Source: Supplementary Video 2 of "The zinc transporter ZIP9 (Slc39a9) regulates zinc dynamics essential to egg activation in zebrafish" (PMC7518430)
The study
The authors used CRISPR/Cas9 to make zebrafish lacking ZIP9 (Slc39a9), a zinc transporter that is also a membrane androgen receptor, and compare eggs of mutant and wildtype females, including how zinc behaves when the egg is activated.

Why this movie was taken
It is the mutant half of a pair; a separate movie shows a wildtype egg. One zip9-/- egg, stripped from an anaesthetised female and held before activation (meiosis II arrest) in saline, was loaded with FluoZin-3 AM, a dye for free zinc inside the egg (green, brighter with more zinc), then washed. A 15 µl drop of water was placed on the egg to activate it, and imaging began after the drop was added. Single panel, Nikon Ti2 microscope. Images about every 20 s; the printed clock runs from 0:00:00.207 to 0:09:40.034, and many file frames are repeats. Printed exposure 30 ms. Scale bar (red) 100 µm. The animal pole is not marked.

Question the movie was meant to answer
Where is the zinc signal inside a zip9-/- egg, and does its distribution or intensity change over the ten minutes after activation?

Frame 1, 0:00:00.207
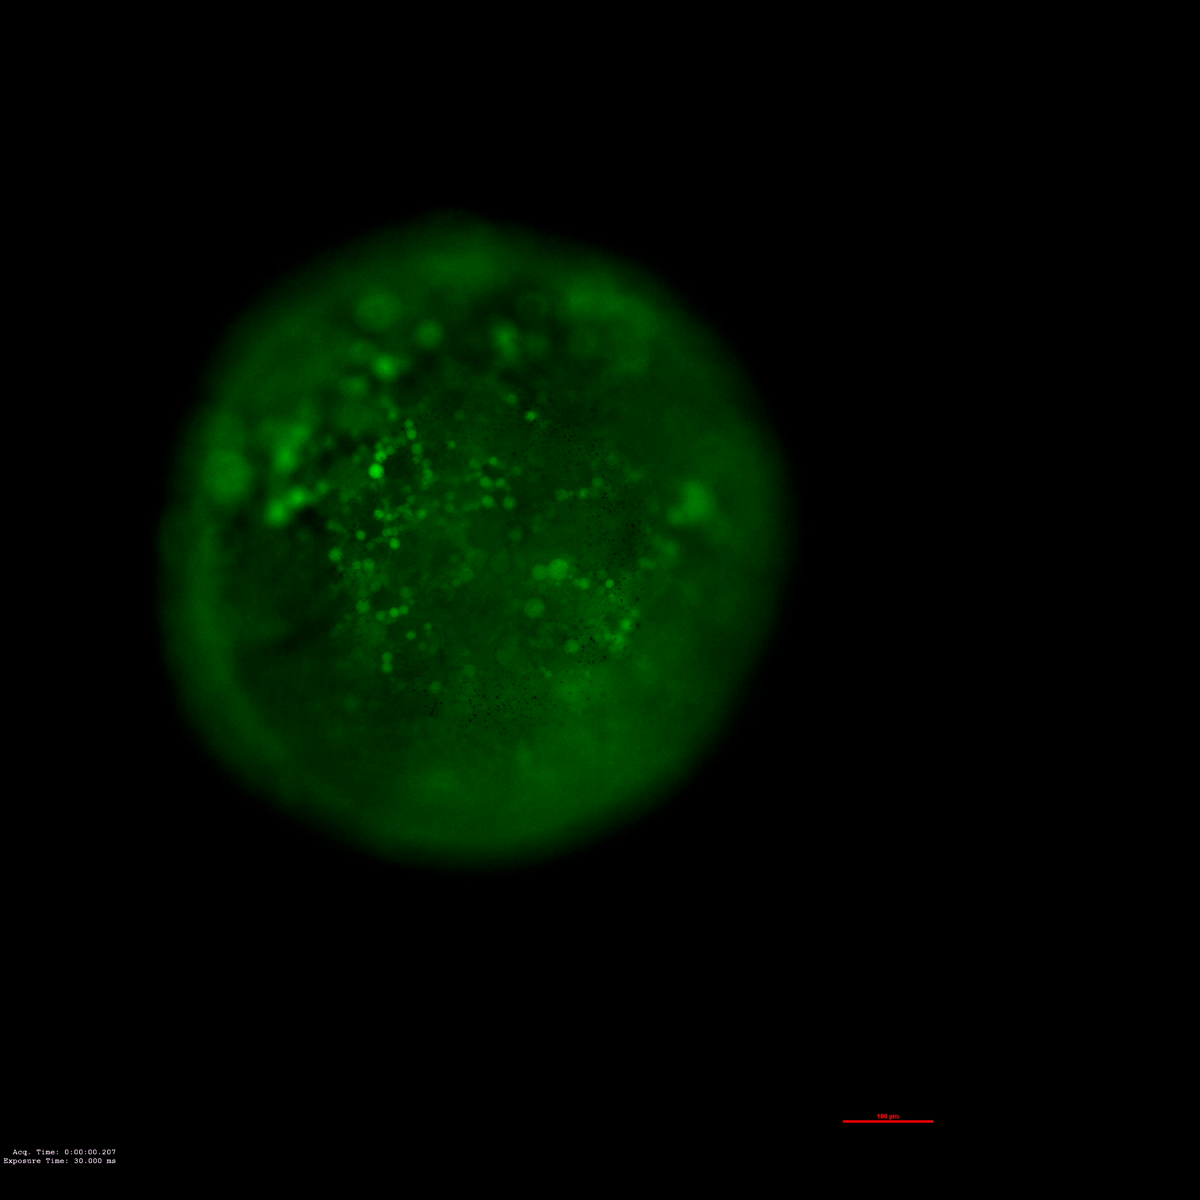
The subject is a single zip9-/- zebrafish egg about 0.7 mm across, with a yolk-filled interior under a thin cortex packed with cortical granules. In zebrafish, water alone activates the egg without sperm: calcium rises, the granules fuse with the plasma membrane over minutes, their contents lift the chorion, and cytoplasm streams to the animal pole to build the blastodisc. Mammalian eggs also expel zinc from cortical vesicles at activation, which helps them leave meiotic arrest, and fish eggs release zinc too. ZIP9 carries zinc into the cytoplasm, so losing it could leave the vesicles underfilled. The test is whether this egg holds a vesicular zinc store, and whether it discharges or moves.

Just after the water drop, the egg still holds FluoZin-3-reporting zinc in discrete compartments. Round bodies of roughly 10–15 µm, single or in short chains, stand out against a dim, diffuse signal, with larger blurred ones out of focus toward the margin. They are unevenly distributed, with sparse regions between clusters. Their size and position suggest cortical granules, though yolk bodies or dye trapped in organelles could look similar. No blastodisc is evident. With no pre-activation frame, some release may already have occurred, and brightness alone cannot show a deficit without the wildtype egg.

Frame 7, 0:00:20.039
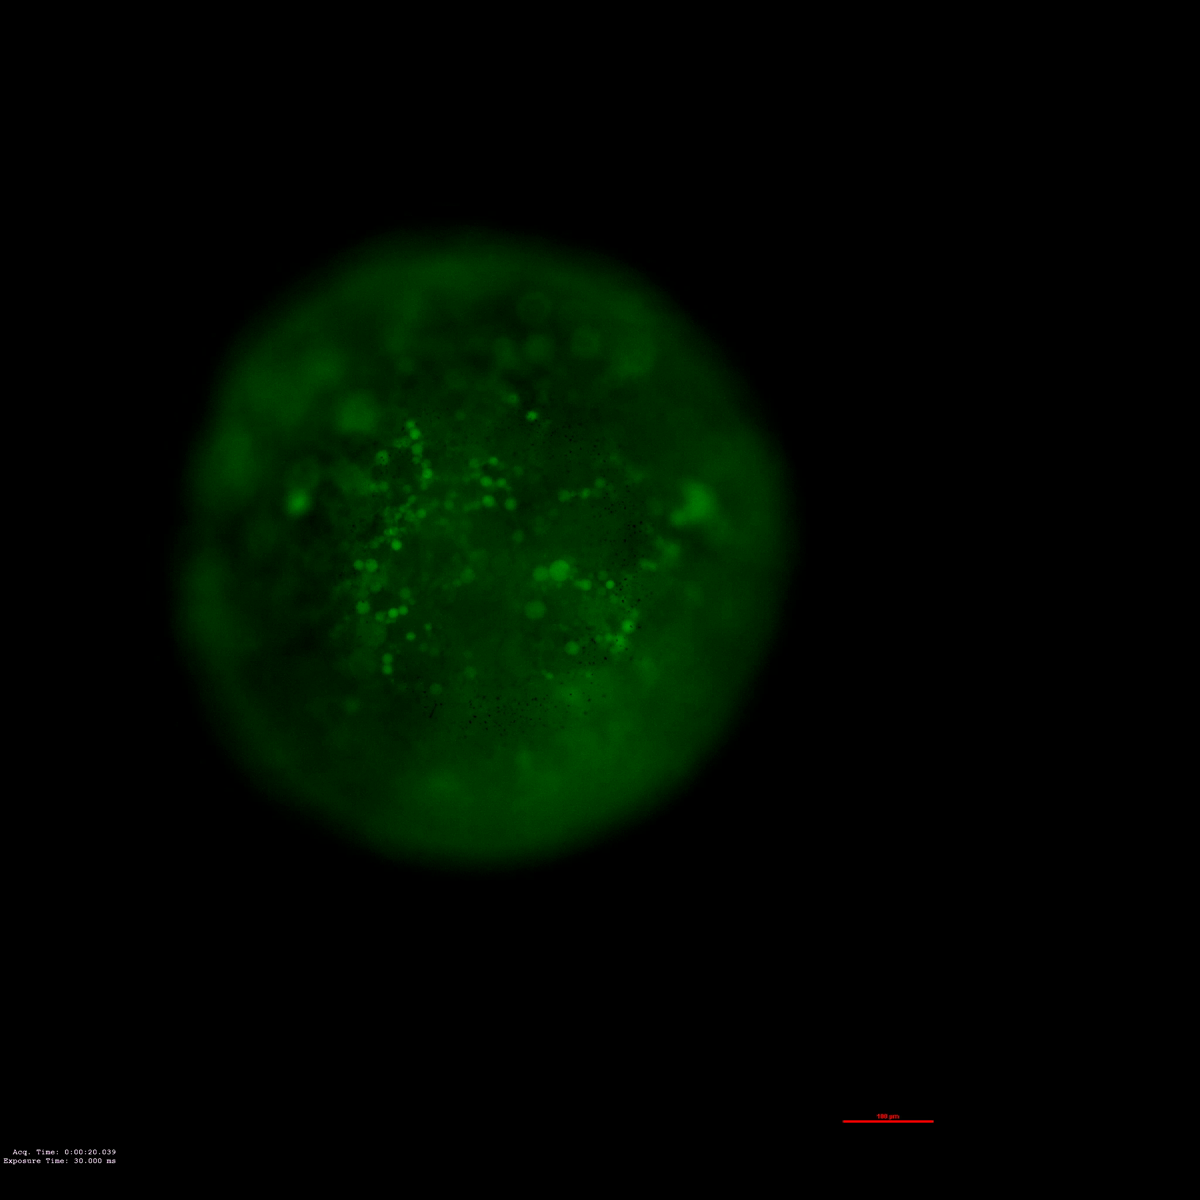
The egg is losing zinc-bearing bodies from one flank and the margin next to it while those elsewhere stay put, which fits a local start to cortical granule exocytosis. Within 20 s roughly a third of the detectable bodies go, including most of the bright, defocused clusters near that flank and the brightest sharply focused body. Others in its chain, only tens of micrometres away, remain sharp and almost stationary, as do those in the centre and on the opposite side. Uniform bleaching or a whole-field focus change would not spare them, so the missing bodies probably fused and emptied. This strengthens the granule reading and suggests that the zip9-/- egg can still discharge some of its zinc.

The diffuse signal also falls across the whole egg, by about 15% over the centre and far side and by up to a third toward the flank. Surviving bodies still stand out as strongly from their surroundings, so dimmer lighting or bleaching fits poorly; the haze may include out-of-focus light from bodies that have emptied. The flank draws inward by 15–20 µm, perhaps through cortical contraction, and local movement could carry some marginal bodies out of focus. No zinc plume appears outside, but with the dye washed from the medium, zinc released without dye would not be seen.

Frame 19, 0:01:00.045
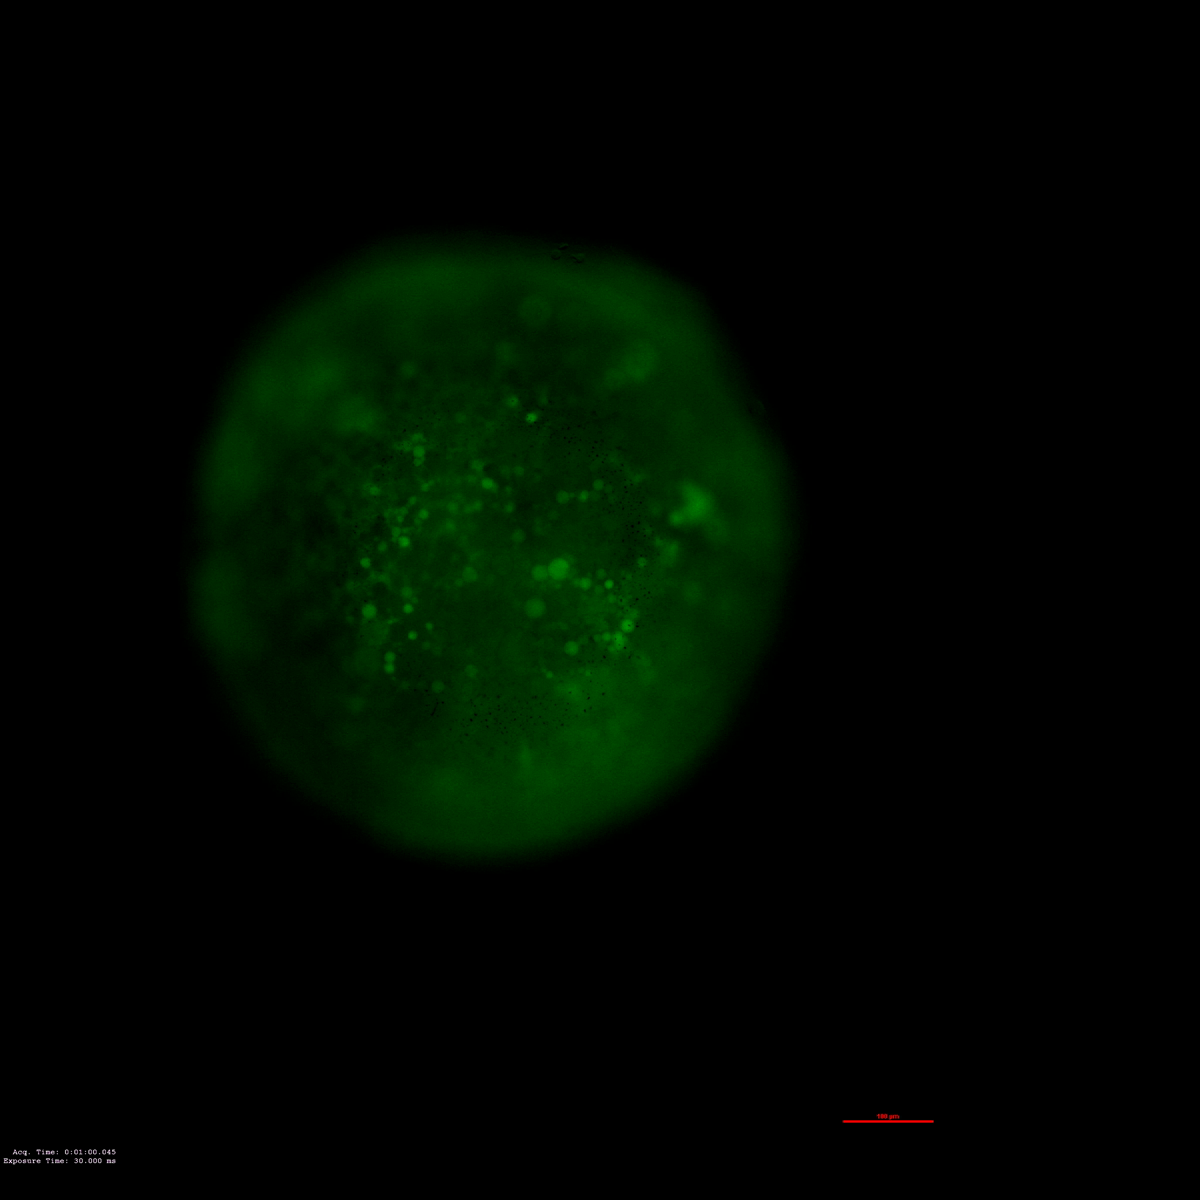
The zip9-/- egg keeps discharging its zinc-bearing bodies, and the losses now reach inward from the flank where they began. By 40 s the bright body nearest that margin is gone, along with several blurred ones at the adjoining edge. By 1 min the chains farther in have thinned, with whole bodies missing from groups whose neighbours remain. The clusters on the opposite side hardly change, which again argues against bleaching. This order fits exocytosis following a spreading activation signal, probably the calcium wave known in fish eggs, but calcium is not imaged and survivors leave no clean front.

The surviving bodies on the active side shift about 5 µm toward the centre as their margin retracts another 15 µm, so the cortex there is probably contracting, and some apparent losses may be focus changes. Between 40 s and 1 min another stretch of margin pushes out by about 15 µm into a blunt shoulder, with flattened surface beside it. Contraction elsewhere could squeeze the egg outward there, or the surface may be tugging on the chorion. The diffuse signal slips a little further over most of the egg and most strongly on the active flank, giving no sign that the lost zinc accumulates in the cytoplasm.

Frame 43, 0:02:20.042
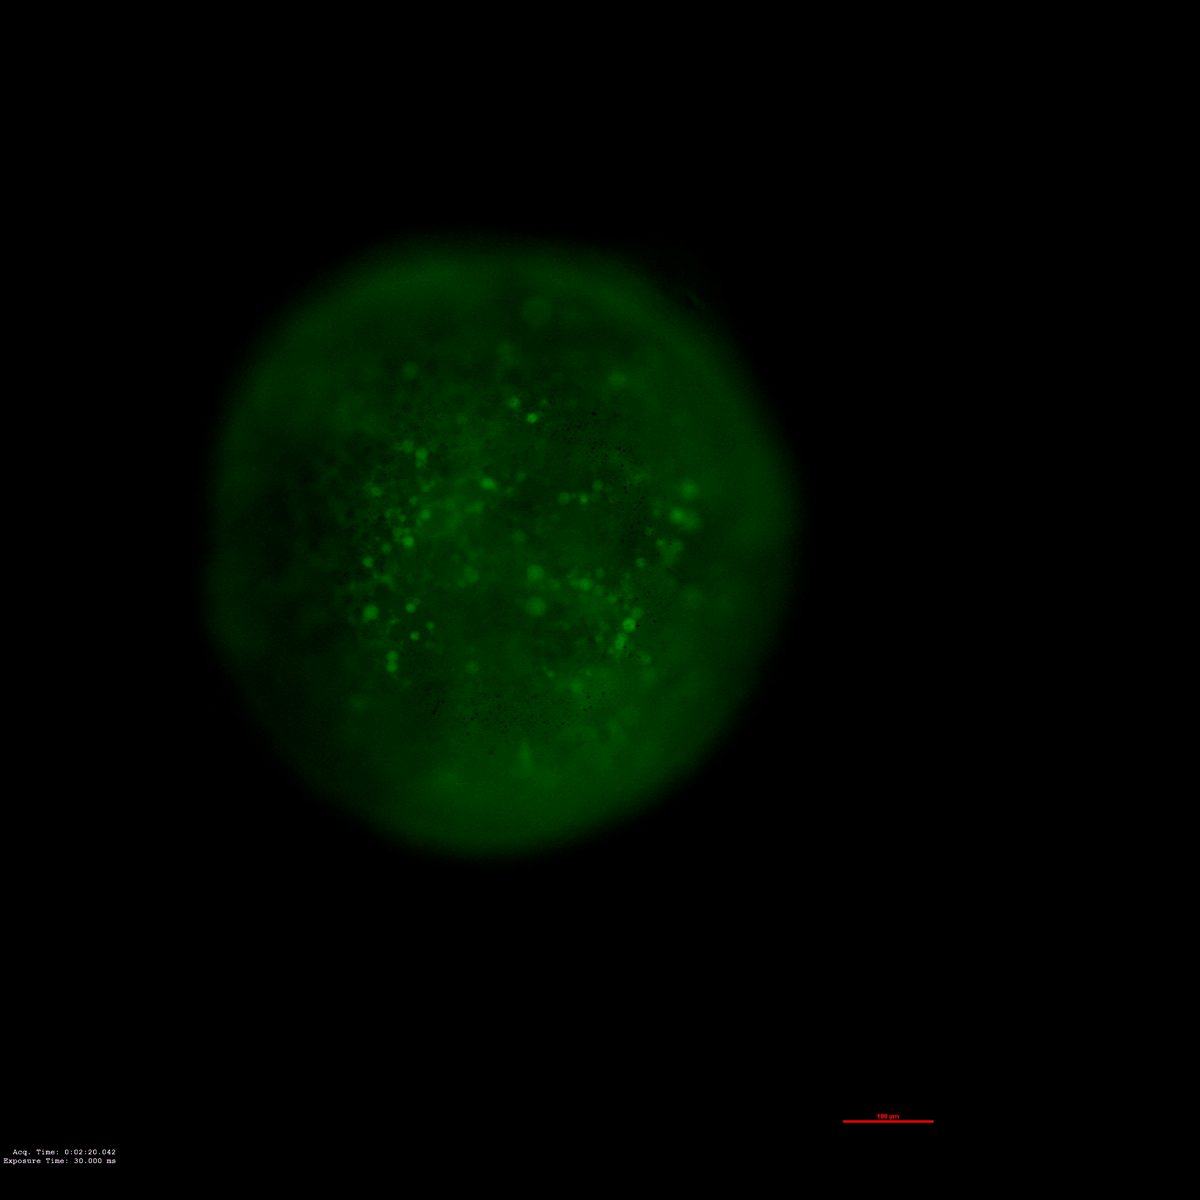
The zip9-/- egg is now losing zinc-bearing bodies on the side that had been spared, so discharge appears to have spread across most of the visible surface. One sharp body in the inner group opposite the first flank is gone by 1:20, and the remaining blurred clusters near the first flank fade by about 1:40. A large bright body near the centre vanishes by 2:00 while its neighbours stay, and by 2:20 the bright cluster at the opposite margin has shrunk to a few separate bodies. This order fits granule exocytosis behind a travelling signal, though individual bodies lag, so local readiness to fuse probably varies too. Many sharp bodies remain in both inner groups, as granules yet to fuse or as stores that never will.

The diffuse signal now turns upward over the centre by about 5% and more toward the far side, while the first flank keeps dimming. Free zinc or dye may be redistributing inside the egg, but a thicker or refocused layer under a contracting cortex would look the same.

Most of the first flank's further 12–16 µm retraction comes between 2:00 and 2:20, when bodies on several sides step a micrometre or two toward the centre, which favours a brief cortical contraction. The shoulder elsewhere subsides, leaving a faint haze just outside it that could be a lifting membrane or leaked dye.

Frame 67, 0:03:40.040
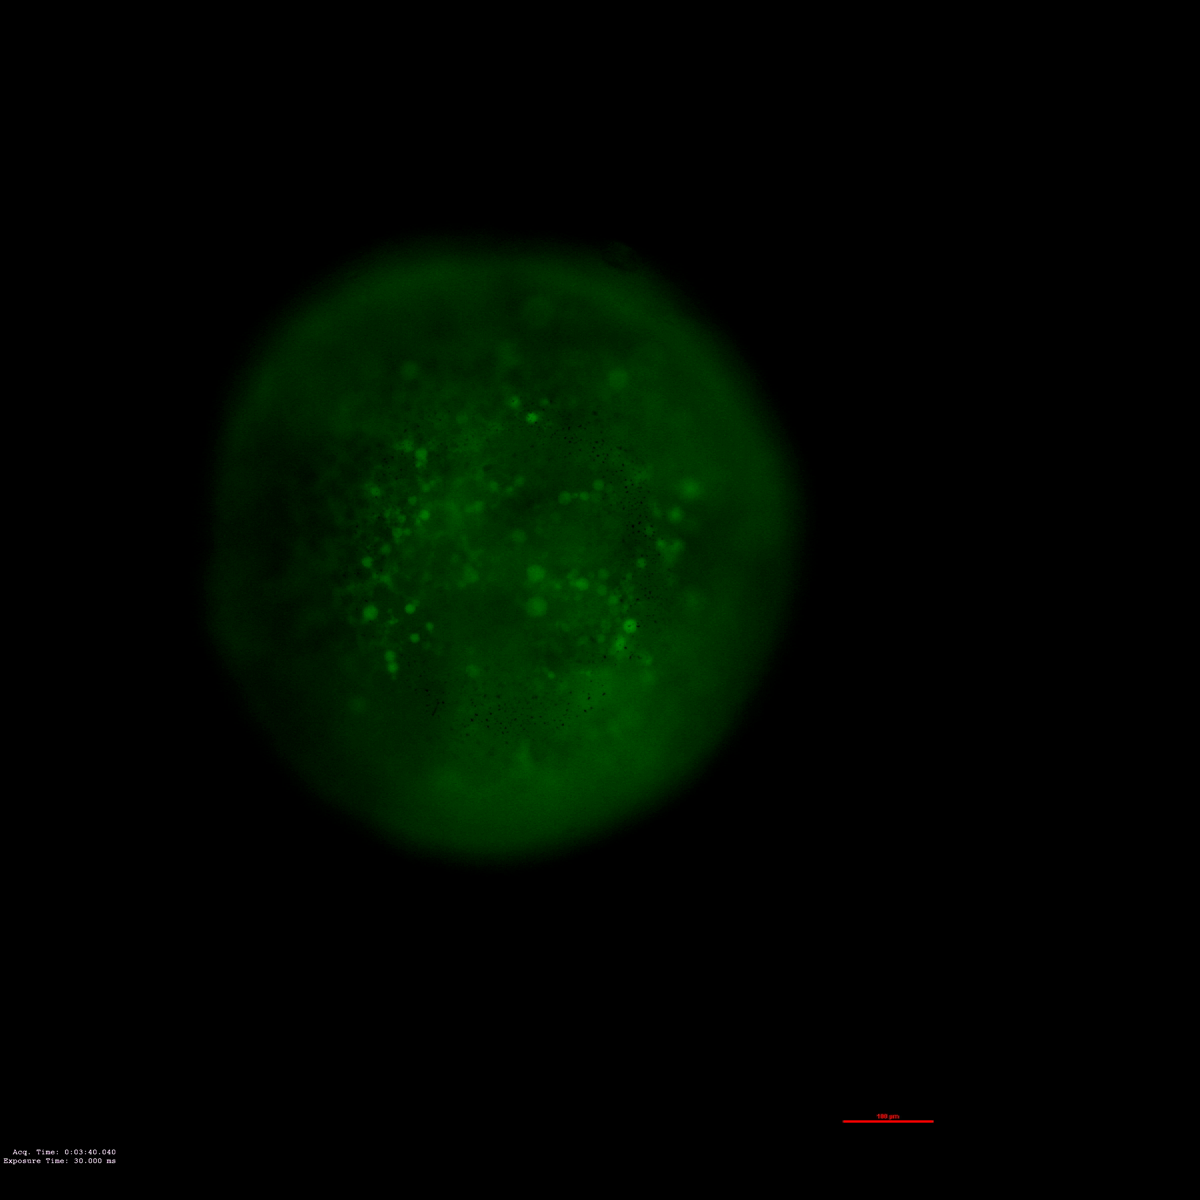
The zip9-/- egg's discharge has slowed to scattered single events, as if the main wave has passed and late granules are now fusing one by one. By 3:00 two bright bodies on the first-affected side are gone, one nearer the centre and one in the outer chain. A blurred body on the other side disappears by 3:20, and one of the pair near the opposite margin vanishes by 3:40. Each goes within about 20 s while close neighbours hold their position and brightness, which fits abrupt exocytosis better than bleaching or a focus shift. The mixed locations suggest that local readiness to fuse now matters more than distance from the start.

Most surviving bodies are almost unchanged, so much of this remaining pool may be slow granules or non-secretory zinc stores. The diffuse signal rises further, by about 5% over the centre and 10–15% in parts of the far side, while the first flank dims. Surviving bodies do not brighten above their surroundings with it, so stronger lighting would not explain the change. Zinc entering the cytoplasm, dye spreading from emptied bodies or a small shift of cytoplasm could each do so. The rise is broad, and no blastodisc is evident. The first flank has almost stopped retracting, so the cortical contraction has probably paused.

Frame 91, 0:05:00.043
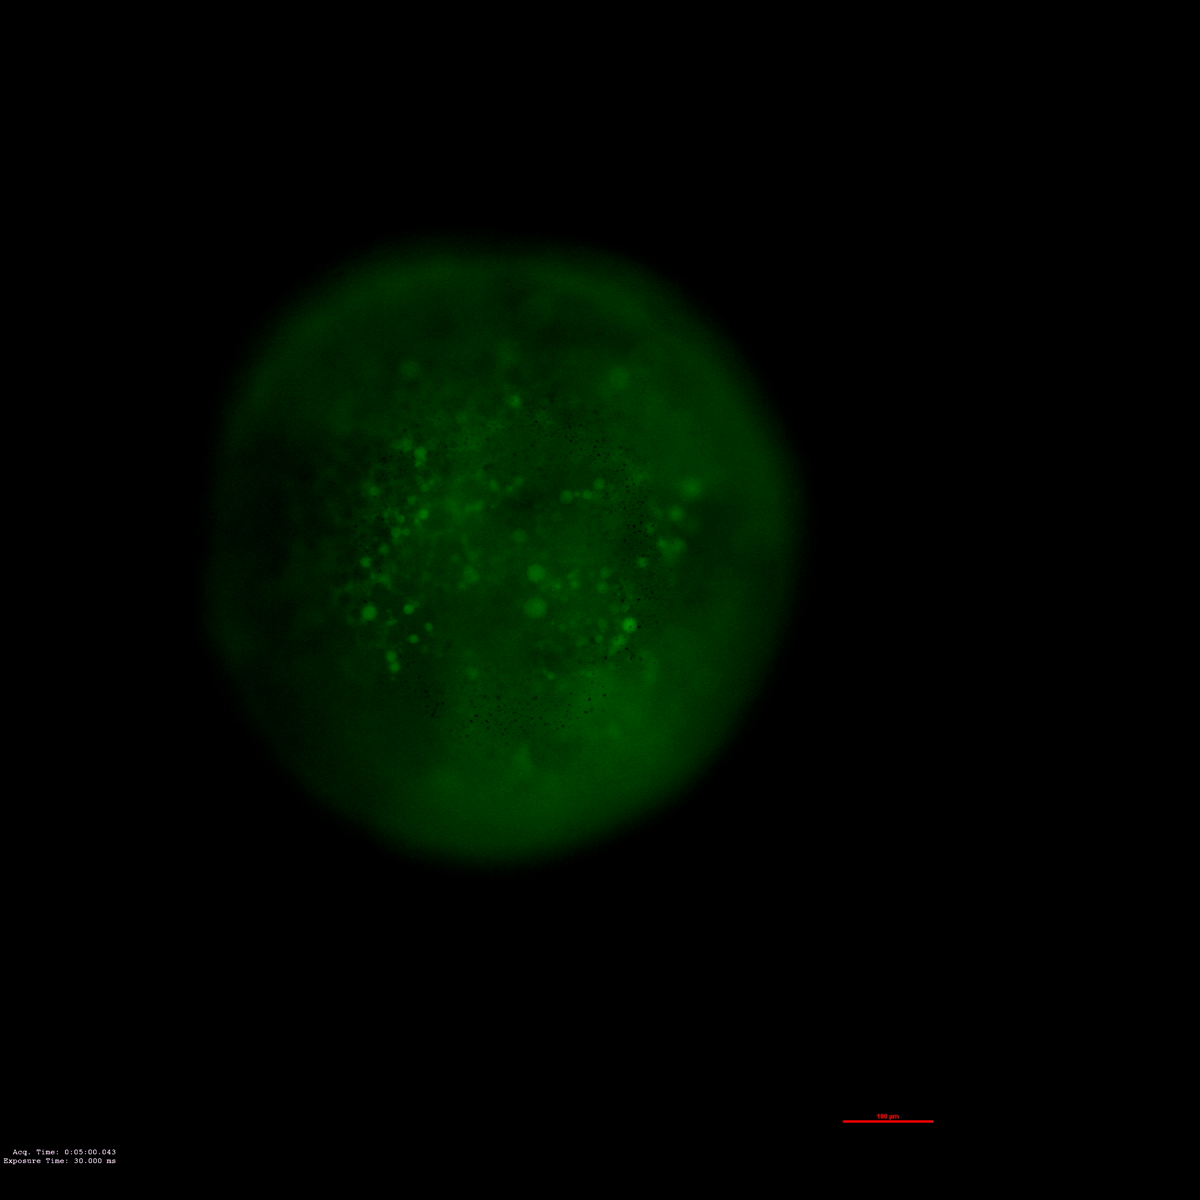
The zip9-/- egg is still emptying zinc-bearing bodies one at a time, more slowly than in the first two minutes and at scattered sites, which continues the late, asynchronous phase of probable granule exocytosis. By 4:00 the brightest sharp body of a small pair well away from the inner groups is gone, along with one that touched a large bright body in the group opposite the first-affected flank. By 4:20 that same group loses another bright member, and by 4:40 two faint, out-of-focus bodies on opposite sides have disappeared. Nearby bodies keep their position and focus, so a global focal shift or bleaching explains these losses poorly.

Most of the remaining bodies persist, including the two large central ones. They are either reluctant granules or non-secretory stores, which the dye cannot distinguish. The modest diffuse rise levels off by about 4:20 and then slips slightly, so whatever fed it has stopped or is being offset by zinc binding or loss. The first flank goes on dimming, and nothing gathers at a forming blastodisc. The first flank's margin hardly moves, and an adjoining stretch eases outward by about 4 µm, consistent with a paused or slowly relaxing cortex.

